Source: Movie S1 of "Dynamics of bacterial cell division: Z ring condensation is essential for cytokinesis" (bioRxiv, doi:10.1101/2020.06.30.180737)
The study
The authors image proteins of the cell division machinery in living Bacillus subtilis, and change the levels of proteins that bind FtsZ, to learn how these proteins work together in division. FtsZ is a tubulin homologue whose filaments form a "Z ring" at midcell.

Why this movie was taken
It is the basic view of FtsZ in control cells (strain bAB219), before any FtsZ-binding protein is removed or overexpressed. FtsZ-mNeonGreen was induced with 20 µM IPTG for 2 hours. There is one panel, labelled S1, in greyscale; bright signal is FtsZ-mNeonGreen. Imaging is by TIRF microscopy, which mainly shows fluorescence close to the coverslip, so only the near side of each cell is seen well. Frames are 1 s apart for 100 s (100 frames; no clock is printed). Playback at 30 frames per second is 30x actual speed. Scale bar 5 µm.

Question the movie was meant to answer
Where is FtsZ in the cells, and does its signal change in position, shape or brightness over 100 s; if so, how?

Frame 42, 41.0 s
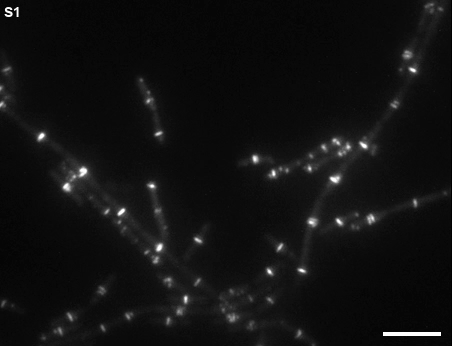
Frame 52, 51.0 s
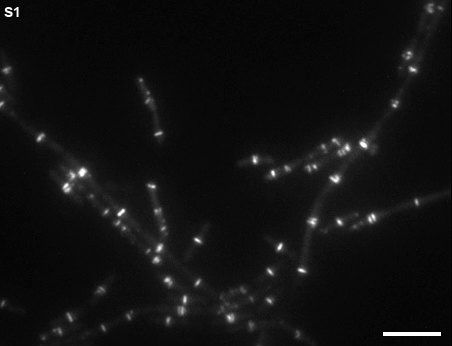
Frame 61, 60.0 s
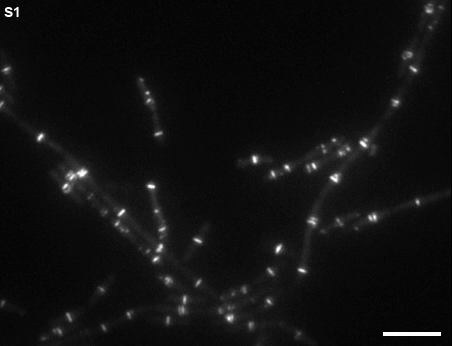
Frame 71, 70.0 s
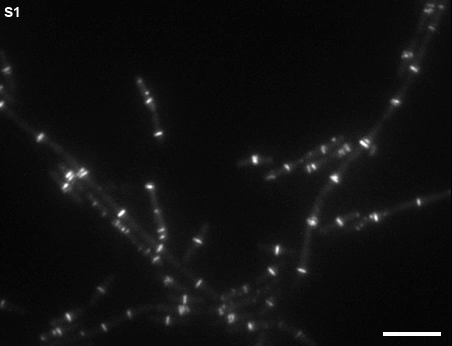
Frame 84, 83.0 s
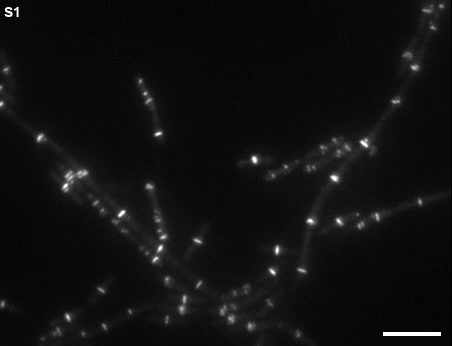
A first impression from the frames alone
A transverse FtsZ band is replaced by a streak lying nearly along the cell, which then vanishes. Seen: the end site is a crisp transverse band until about 62 s and dims by 65 s. By 67 to 73 s the signal there is an elongated streak, well under 1 µm long, lying closer to the long axis than across it. It is almost gone by 76 s. The notes call this a faint streak and do not discuss its orientation. Established: other work proposes that treadmilling removes misaligned FtsZ filaments. Inference: a bundle may have lost its circumferential alignment, lain along or obliquely to the cell, and been lost within seconds. This would be a disassembly route through misalignment rather than simple fading in place. The streak could also be newly nucleated filaments, or two spots blurred together.

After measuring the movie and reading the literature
FtsZ band fades without turning; nearby foci remain
Near one end of a bacterium, a band of the division protein FtsZ fades without turning, dim signal beside it looks for a few seconds like a short streak along the cell, and a new band forms at the same place about 20 seconds later.

This is one event in one cell. Whether the streak is one bundle or two foci cannot be resolved at TIRF resolution in this movie, and nothing here tests a cause. What can be tested, whether the band itself turned, came out against the first reader.

The transverse FtsZ band dims in place over frames 50-67, losing 63% of its signal while staying 75-85 degrees from the cell axis. A poleward focus appears in frame 67 beside the intact band (z = 14); no clear focus is found there in frames 54-66. In frame 68 a transverse remnant and the second object coexist. The streak is therefore not the band lying down. My earlier claim that an older neighbour was unmasked is not supported and is withdrawn.

The streak lasts frames 69-74, about 0.5-0.6 µm long and 12-19 degrees from the axis. It starts at 27% of the frame-60 signal and brightens before shrinking to one spot; a near-transverse band is rebuilt at the site by about frame 90. One rod fits better in frames 71-72, two foci 280 nm apart modestly better in 74-75, and deconvolution shows two maxima in 74-76. Drift and compression do not explain it.

In 11 hand-drawn cells from this movie and the S6 control, 12 of 12 fading transverse tracks ended within about 10 degrees of their starting angle, though selection limits how far a track could turn; 2 of 12 were followed by an axial shape. Three measurements lean the other way. Axial shapes follow transverse tracks more often than chance (6 of 35, 2.6 expected, p = 0.04). Of 63 tracks that start transverse, 8 end axial; most look like neighbouring foci joining, and one in S6 cell e turns gradually and is unresolved. Axial tracks are 1.5 frames shorter at matched brightness (p = 0.004), but in 33 of 39 the site still has signal after the shape ends, so this is not clean evidence of faster loss. Crowded, changing foci would give all three.

The paper reports treadmilling, 8.1 s subunit lifetimes and loose early rings; no figure viewed follows orientation. The nearest paper, PMC8079713, describes sparse, dynamic nascent rings in this species. PMC11473364 proposes dissolution of misaligned filaments. Ordinary turnover at an uncondensed site is the best reading (about 75%); a new single oblique bundle is the main rival (about 20%), and removal by misalignment remains possible (about 10%) but untested.

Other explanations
(1) The band turns, loses alignment and is lost (first reader): ~4%. For: order of events; axial shapes follow the end of a transverse track more often than chance in the 11 cells (6 of 35 axial tracks vs 2.6 expected, p = 0.04, radius chosen after the fact to include this event; 5 of 35, p = 0.03 at a smaller radius); without orientation filtering 8 of 63 tracks that start transverse end axial, at least one (S6 cell e, f42-57) gradually. Against: no angle drift here, old and new objects coexist, streak brightens; on viewing, most of those 8 are neighbouring foci joining the shape, S6 cell e is unresolved. (2) A newly formed single oblique or axial bundle beside the band: ~20%, raised after a check. For: no focus before f67, rod better in f71-72, brightening. Against: two maxima by f74-76. (3) Overlapping cell, drift, focus, codec: ~1%. LIFETIME TEST: axial tracks are shorter at matched brightness by 1.5 frames, one-sided permutation p = 0.004, which favours the first reader's prediction. But tracks are not independent, and 33 of 39 axial tracks still have signal at the site after the axial shape ends (72 of 82 transverse), so it measures shape change at least as much as loss of filaments.

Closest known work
Nearest: PMC8079713 (opened in passages): nascent B. subtilis Z rings are sparse, wide and visibly dynamic, with highly variable axial thickness; same kind of site, but no account of a streak. PMC11473364 (opened in passages): treadmilling orders FtsZ by dissolving misaligned filaments, in simulation and E. coli FtsZ in vitro, compared with B. subtilis ring formation; same idea as the first reader's, but no ring bundle turning before loss. PMC7078482 (opened in passages): polar FtsZ rings are disassembled by Min, minutes scale. PMC7858058 (opened in passages): noc mutants shed spiral FtsZ from rings. PMC6917738 (abstract only). Left as new: only one unresolved few-second shape at one site.

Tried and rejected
Withdrawn from the first version: '4 of 36 axial tracks follow a transverse band' and '0 of 6 fading bands followed', because their search radii missed the known event; replaced by a check at 6.5 px, which finds it. Withdrawn: poleward ROI of 39-77 as evidence of an earlier focus; ~37-40 is the cell's own level at that spot, and the fit finds none before f67. Automatic cell-axis maps rejected for low coherence and SIM patterns; S5 and delta-ZBP counts unused. Two-spot fit at sigma 1.5 alone was too broad. Moment angle of a swap also passes through intermediate values in simulation, so the angle jump alone proves nothing.

